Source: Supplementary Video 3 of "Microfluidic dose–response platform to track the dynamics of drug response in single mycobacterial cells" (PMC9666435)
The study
The authors build a microfluidic device in which a thin PDMS membrane holds bacteria against a coverslip under flowing medium, and a dilution tree feeds five groups of chambers with different drug concentrations. They use it to follow mycobacteria by time-lapse microscopy.

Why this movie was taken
It tests the device with slow-growing Mycobacterium tuberculosis and moxifloxacin, which targets DNA gyrase. The strain makes GyrA-mCherry (the drug target; apparently red/magenta) and constitutive cytosolic GFP (green), used to identify bacilli and judge their viability or lysis. Blue appears to be phase contrast. Five panels show different chambers: far left no drug, the other four different constant doses (1.25, 2.4, 3.6 and 5 times the MIC of 50 ng/mL; probably rising to the right). Drug-free medium comes first, then drug for 2 days, then drug-free medium; the legend gives 5 days before and 3 after, the main text almost 4 and 5. Images about every 3 h; printed clock 0 to 258 h. Scale bar 5 µm.

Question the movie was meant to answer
How do growth, cell size, and the GFP and GyrA-mCherry signals of the bacilli compare between drug doses over time?

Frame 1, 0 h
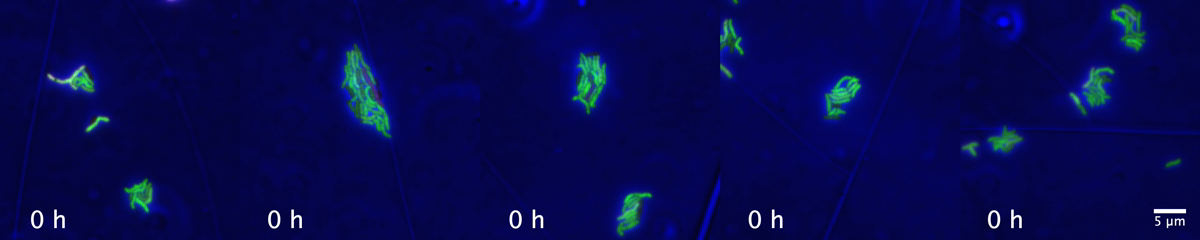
These are *Mycobacterium tuberculosis* bacilli, rods a few micrometres long held under a thin membrane in flowing medium. In other work, mycobacteria elongate by inserting new wall at their poles, and this species typically divides about once a day. Sister cells often stay side by side, helped by a waxy, mycolic-acid-rich envelope. DNA gyrase, a GyrA–GyrB tetramer, cuts and reseals DNA to relieve the supercoiling strain of replication and transcription. It is this species' only type II topoisomerase, so it must also unlink the finished chromosomes. Moxifloxacin traps gyrase on cut DNA, stalling replication and leaving double-strand breaks. The experiment asks how two days of this damage, at rising multiples of the MIC, alters growth, size, GyrA-mCherry and GFP, and whether bacilli recover afterwards.

No drug has arrived yet, so all five chambers are at baseline. Nearly all bacilli retain cytosolic GFP, which indicates intact envelopes but cannot by itself show growth. They lie in small clusters of aligned rods with a few loners, probably young microcolonies or clumps carried in at loading. GyrA-mCherry is faint in most; one bacillus in the drug-free chamber is unusually bright, and a cell beside the largest cluster, in the next chamber, shows mCherry with little GFP, possibly already compromised. Starting cluster sizes differ, so doses are best compared by relative growth.

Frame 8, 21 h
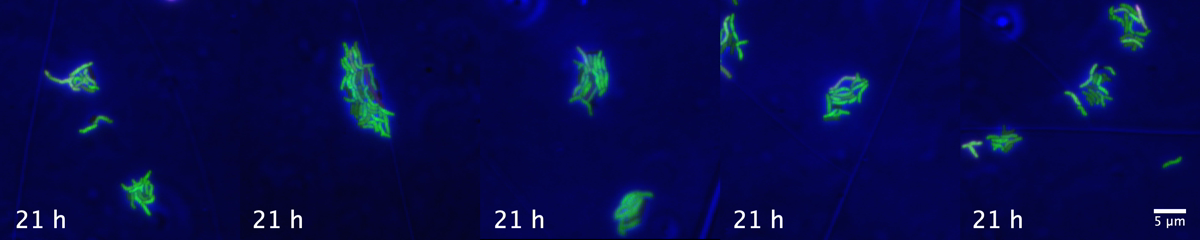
The bacilli are growing slowly without drug, and most clusters have expanded modestly, well short of an obvious doubling. That is plausible for a species that divides about once a day, perhaps still adapting after loading. In the drug-free chamber, the lone bacillus has lengthened and the lower cluster has spread. Along the edge of the largest cluster, in the next chamber, a rod swings gradually outward from about 6 h onward. Mycobacteria are non-motile, so neighbours elongating in a confined layer are probably pushing it.

Not every cell takes part. The mCherry-positive, GFP-poor cell beside that cluster shows no clear growth, which supports the idea that it is compromised, and a patch of GFP-dim rods nearby stays dim.

GyrA-mCherry also varies before any drug: the bright bacillus in the drug-free chamber has lost much of its excess signal but keeps its GFP, while a small pair in the far-right chamber has become brighter in both. A later mCherry rise in a single cell therefore need not be a response to moxifloxacin.

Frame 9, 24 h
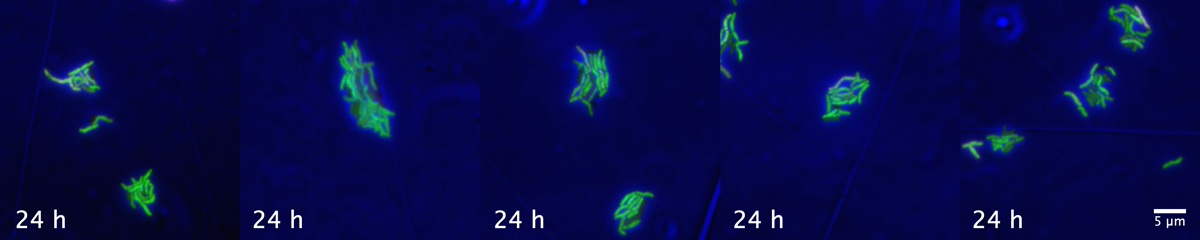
The bacilli show no clear change over these three hours, in any chamber. That fits their pace: at roughly one division a day, a rod 2–3 µm long would add only a few tenths of a micrometre in this time, too little to see here. No division or lysis is evident, and the clusters keep their outlines and the arrangement of their rods, including the one splayed out from the edge of the largest cluster.

The differences between cells persist too. The GFP-dim rods in that cluster and their mCherry-positive neighbour stay as they were, so the dimness looks like a lasting state of those cells, perhaps low metabolic activity or earlier damage, rather than GFP leaking out now. The largest cluster's softer GFP, and the sharper rods in the lower cluster of the middle chamber, come from focus drift and do not report a change in GFP content.

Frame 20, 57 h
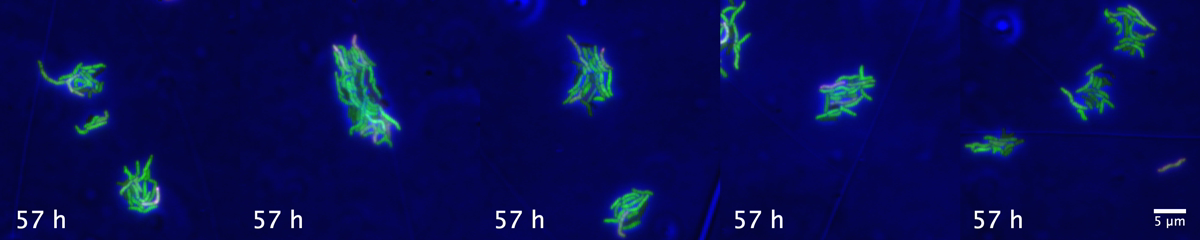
The bacilli keep growing before any drug arrives, but not equally. Over these 33 h the area they cover expands about 1.6-fold in the drug-free chamber, a doubling time near 48 h, against 1.2- to 1.4-fold elsewhere, with least at the highest dose position. The once-a-day pace assumed earlier therefore looks too fast here, though overlapping cells could hide some growth. The cells also rearrange as they crowd. The lone bacillus in the drug-free chamber becomes two overlapping rods by 33–39 h, which lie folded side by side by 51 h, probably daughters. In the lower cluster, an outward-pointing rod swings to lie along the edge by 36 h, while others lengthen outward.

GyrA-mCherry shifts between individuals. It rises strongly in a bent rod of the drug-free cluster from about 45–51 h while GFP there stays high, and in some cells of the largest cluster. A solitary bacillus at the highest dose position gains mCherry from about 42 h and keeps lengthening, from roughly 3.3 to 4.1 µm by 57 h. Slow dilution in a stalled cell does not explain that rise, so altered expression is more likely. The bright pair in the same chamber loses its excess as it aligns with its cluster. Moxifloxacin explains none of this.

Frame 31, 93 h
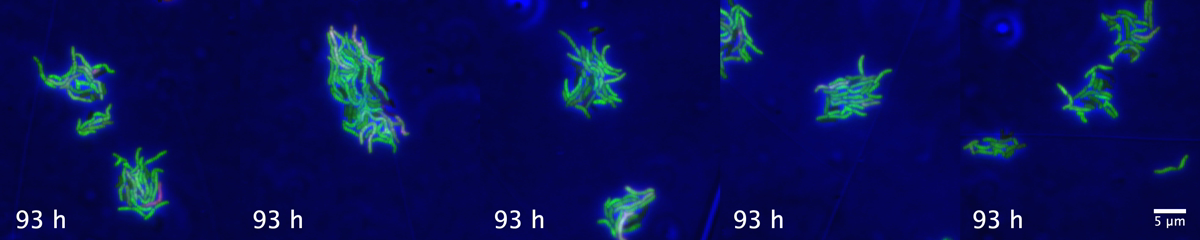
The bacilli go on growing without drug, or with the switch only just due if the main text's "almost 4 days" is right. Rods now project from the drug-free clusters and from the fourth chamber's cluster, and two clusters at the highest dose position have nearly bridged the gap between them. The small, dim cluster there barely expands, so growth remains uneven.

GyrA-mCherry rises have at least two outcomes. The solitary bacillus loses its excess by about 78 h while its GFP holds and its length increases from about 4 to almost 6 µm, so its rise was reversible; falling expression and dilution by growth probably both contribute. The bent rod in the drug-free cluster takes another course. Its mCherry peaks around 63–69 h and then declines slowly, but GFP at its position drops to less than half by 93 h, so it probably lost cytosol or stopped making protein while gyrase lingered. Bright spots also come and go in rods of the largest cluster.

At that cluster's edge, a GFP-bright rod loses about a third of its GFP between 87 and 93 h without changing shape, and its mCherry stands out more. Partial leakage is possible, but most of its GFP remains. Background damage of this kind would complicate attributing later losses to moxifloxacin.

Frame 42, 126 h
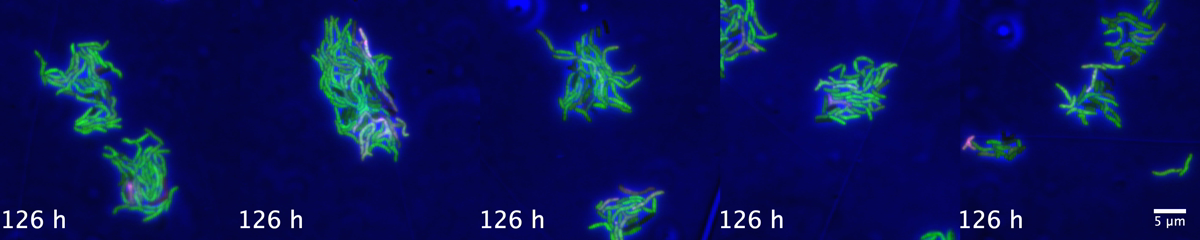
The drug-free bacilli keep dividing and expand clearly. Two of their clusters meet around 111–114 h, and rods at the edge of the third kink into sharp V and Y shapes, probably daughters hinged at a shared pole after the snapping separation known in mycobacteria (PMC6978421). GFP-poor bodies persist among growing neighbours, so moxifloxacin is not needed to produce them.

No dose label has appeared by 126 h, so the other chambers are probably still drug-free as the legend implies, although the main text would allow drug from about 96 h. Rods still lengthen from the middle chamber's cluster, a projecting rod in the fourth folds back, and the solitary bacillus at the highest dose position kinks into two joined rods. The chambers already differ widely: since the start, covered area has grown almost six-fold in the drug-free chamber, about three-fold in the next three and only two-fold at the highest dose position. Later dose comparisons must allow for these unequal starting rates.

GyrA-mCherry rises strongly in single cells: one at the dim cluster's end from about 105 h, with little GFP left, and a long edge rod in the largest cluster from about 114 h. A drug-free bacillus brightens over the same hours, so cell-to-cell variation is explanation enough. No widespread GFP loss follows yet.

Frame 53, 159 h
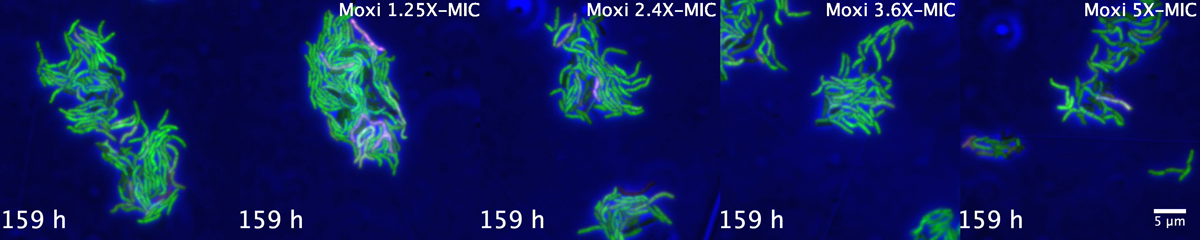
Moxifloxacin is now probably present, but over roughly its first day it neither slows expansion nor causes widespread GFP loss. The dose labels first appear at 132 h and rise to the right. Each treated chamber goes on expanding at about its earlier pace: area doubles in roughly 50–90 h at 1.25–3.6× MIC, and in about 105 h at 5×, which was slowest before.

At 3.6× MIC, rods push out as a chain from the cluster's edge. At 5×, a bar of two rods bridging the clusters kinks into a V at 138–141 h, so daughters can probably still separate early in exposure, and the solitary bacillus's lineage keeps lengthening. Envelope growth evidently outlasts the first gyrase–DNA lesions. In culture, moxifloxacin induces this species' SOS genes within hours, with *recA* peaking near 16 h (PMC7911356), and gyrase depletion makes its cells longer (PMC6443821), so a later block to division would fit, though filamentation remains a guess here.

The drug-free bacilli expand more: two clusters join around 147–153 h, and a rod at the top hooks and then forks, probably separating daughters.

GyrA-mCherry stands out in a rod at 2.4× from about 153 h, and in one at 5× from about 138 h that projects outward by 147 h. Yet the bright end cell of the dim 5× cluster fades, and drug-free cells brighten mildly, so no dose trend is evident.

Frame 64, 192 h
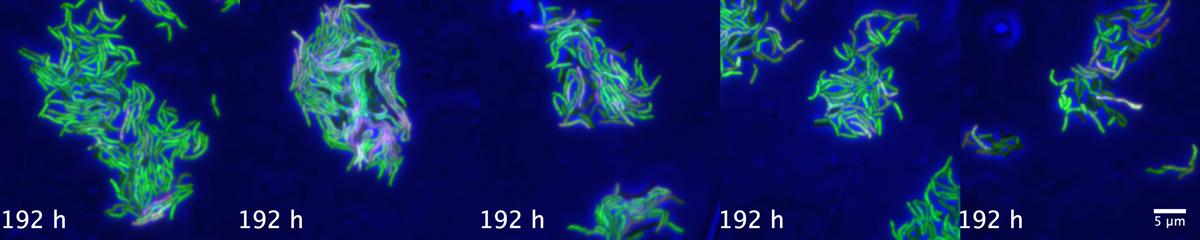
Moxifloxacin exposure appears to end here: the dose labels, first seen at 132 h, last through 180 h and are gone at 183 h, matching the stated two days. The bacilli come through it without widespread GFP loss, so most envelopes stay closed, and they are still expanding. From 159 to 192 h covered area grows about 1.3-fold at 1.25–3.6× MIC, partly by rods entering view at 3.6×, and about 1.2-fold at 5×. There the solitary bacillus's lineage lengthens from roughly 10 to 12 µm in total, while the dim cluster stands still. This says little about survival, since broken chromosomes can doom a cell long before it lyses. In culture at 2× MIC, colony counts fell most steeply only after 48 h (PMC7911356).

Drug-free bacilli multiply most, covering about 1.5 times the area and filling the junction between their merged clusters, while new rods appear nearby from outside the view.

GyrA-mCherry now rises in groups of rods rather than isolated ones: along the 1.25× cluster's edge by 180 h, then at 2.4× and in the upper 5× cluster by 186–192 h. DNA relaxation raises gyrase expression in mycobacteria (PMC4770202), and slower dilution could add to it. Some drug-free rods brighten too, but their average does not rise. At 3.6× the average changes less, so the rise is not clearly dose-ordered.

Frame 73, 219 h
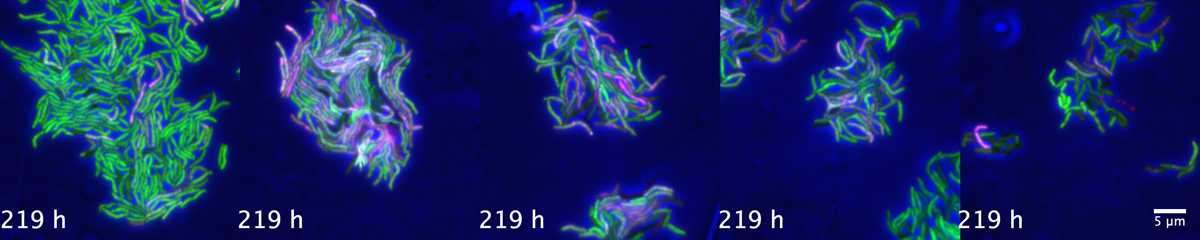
Moxifloxacin's effect develops after the drug has gone. From 192 to 219 h the drug-free bacilli spread about 1.5-fold and their rods separate into V shapes, while treated clusters slow in proportion to dose: about 1.2-fold at 1.25× MIC, 1.1-fold at 2.4× and 3.6×, and none at 5×. The cells that still grow elongate more than they visibly divide. One rod at the 2.4× cluster's edge lengthens from about 5 to 6.5 µm without separating and gains an mCherry-bright tip. Unrepaired breaks and tangled chromosomes could hold back division while wall growth continues.

At 5×, a long rod bright in both signals, the one that projected outward around 147 h, loses its GFP between 192 and 195 h, leaving small GyrA-mCherry spots along its position. This abrupt loss fits lysis, with gyrase perhaps retained on leftover DNA. Another rod loosens from the upper cluster at 198 h and is gone by 201 h, probably carried off by the flow. Many rods in that cluster dim gradually, as do some at 3.6×, suggesting slow leakage or failing protein synthesis; one end of the solitary lineage also dims as mCherry appears.

GyrA-mCherry climbs across much of the 1.25× cluster and in several 2.4× rods, and from about 207 h in one cell of the dim 5× cluster. Continued expression with slowing growth could explain this. Two adjoining drug-free rods brighten too, one with a bright end, so the rise alone does not mark drug damage.

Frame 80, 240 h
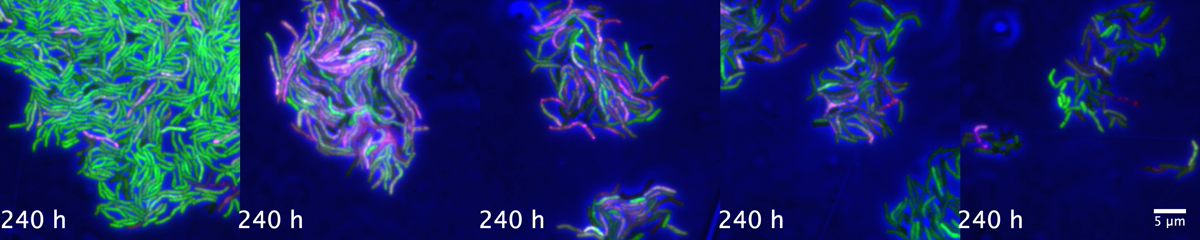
The contrast is now plainest in growth: about two days after moxifloxacin ended, drug-free bacilli multiply towards a closed layer, while treated clusters slow further or stop. Rods entering from outside the view meet the drug-free colony, and the gap between them fills mostly by 231–240 h, so a neighbouring colony's expansion adds to local division. The 1.25× MIC cluster still creeps outward by about a tenth, the 2.4× one slightly less, and the 3.6× and 5× clusters no longer spread. The 2.4× edge rod lengthens further, to about 7.6 µm, without visibly separating. Elongation with division blocked, probably by damaged chromosomes, would explain this slow spread without new colonies of short rods.

GyrA-mCherry increasingly dominates over GFP across the 1.25× cluster and in edge rods at 2.4×. GFP falls at every dose and is dim in most cells at 3.6× and in much of the upper 5× cluster. Failing synthesis or slow leakage remains plausible, but a few 5× rods keep bright GFP, so the loss is uneven. The bright GyrA-mCherry cell in the dim 5× cluster loses its remaining GFP between 231 and 234 h, and its mCherry drops and becomes beaded, which fits lysis.

Two drug-free mCherry-rich rods persist with little elongation as neighbours crowd them, consistent with weak dilution. GFP-poor, mCherry-positive rods also arrive with the neighbouring colony, so such cells arise without drug.

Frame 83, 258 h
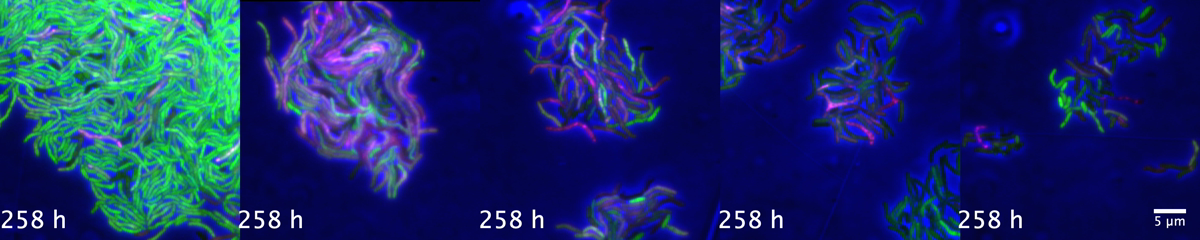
The drug-free bacilli keep multiplying until they fill nearly all their view apart from one open margin. The last large gap inside the layer closes by 246 h as neighbours press on the GFP-bright rod there, and by 258 h rods appear to overlap, probably starting to stack under the membrane. Their mCherry-rich minority persists, though one bright spot fades.

About three days after moxifloxacin, no treated cluster resumes the drug-free pace. The 1.25× MIC cluster at most edges outward and its mCherry stays strong; the others have stopped. The 2.4× edge rod remains a single long rod, now mainly mCherry-positive. This fits lasting chromosome damage that blocks division, but cannot distinguish death from long arrest. GFP dims further at 2.4× and 3.6×, where an edge rod of the 3.6× cluster becomes mainly mCherry-positive, probably through cytosol loss or failing synthesis. At 5×, the remaining members of the solitary lineage dim as well, yet a few bacilli elsewhere, some of them short and rounded, retain bright GFP without elongating, so GFP retention alone does not indicate recovery.

The lysed 5× rod's mCherry spots have lasted over 60 h, and the beaded mCherry left by the dim cluster's GFP-emptied cell weakens only slowly, consistent with protein held on debris.

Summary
Mycobacterium tuberculosis* grows slowly as crowded microcolonies, and moxifloxacin ends this growth late, by trapping gyrase on cut DNA as known from other work. From 0 to 126 h all chambers grew, but unequally: area doubled in about 50 h in the drug-free chamber, 70–80 h in the next three and 120 h at the 5× position. The dose labels were on from 132 to 180 h. During them, treated bacilli mostly kept their GFP and expanded at about their earlier pace. The arrest came afterwards: expansion stopped around 192 h at 5×, later at 3.6×, slowed to a near stop at 2.4×, and only slackened at 1.25×, where the cluster still grew almost 1.5-fold between 180 and 240 h. A 2.4× edge rod lengthened from about 4.5 to 7.6 µm in those hours without separating, so some of this growth was elongation without division. At 5×, one rod abruptly lost its GFP at 192–195 h and another at 231–234 h. Drug-free bacilli formed an almost closed layer by 258 h, partly through a neighbouring colony growing in. Lasting chromosome damage probably explains the arrest, but the movie shows no DNA.

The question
The movie answers it partly. Growth separates by dose only after the drug: from 192 to 219 h, area rose about 1.5-fold without drug, 1.2-fold at 1.25×, 1.1-fold at 2.4–3.6× and not at 5×. The 5× chamber was already slowest before drug, so its deficit is not all moxifloxacin's. From 180 to 258 h, mean GFP fell by roughly 40–60% at every dose, most at 2.4–3.6×, while it rose without drug; some 5× bacilli stayed bright. Mean GyrA-mCherry rose about two-fold or less, peaking near 192 h at 5×, 210–222 h at 2.4–3.6× and about 230 h at 1.25×. Cell size is answered only for a few rods at cluster edges, because crowding hides most cell ends. With one view per dose, dose trends remain tentative.

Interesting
First, GyrA-mCherry ends highest at the lowest dose and peaks earlier at the highest. Lightly damaged bacilli may keep making gyrase as growth slows, while heavily damaged ones stop synthesis or leak. The 1.25× cluster was already the most mCherry-rich before drug, and its relative rise resembles that at 2.4×, so I trust the timing more than the ranking. Replicate chambers, *gyrA* transcript measurements and a second constitutive red reporter would test it.

Second, GyrA-mCherry can brighten before drug and then follow two courses. The solitary bacillus at the 5× position brightened around 42–72 h, recovered and multiplied, whereas the bent drug-free rod lost its GFP as its mCherry slowly faded. I am confident of both courses, less so about the cause. Replisome and RecA reporters, followed through lineages, could show whether such pulses predict survival.

Third, some 5× bacilli keep bright GFP without growing at 219–258 h. They may be dormant survivors, or dead cells with sealed envelopes. I am confident of the retention only. Longer recovery, a membrane-potential dye and inducible reporter expression would distinguish these.

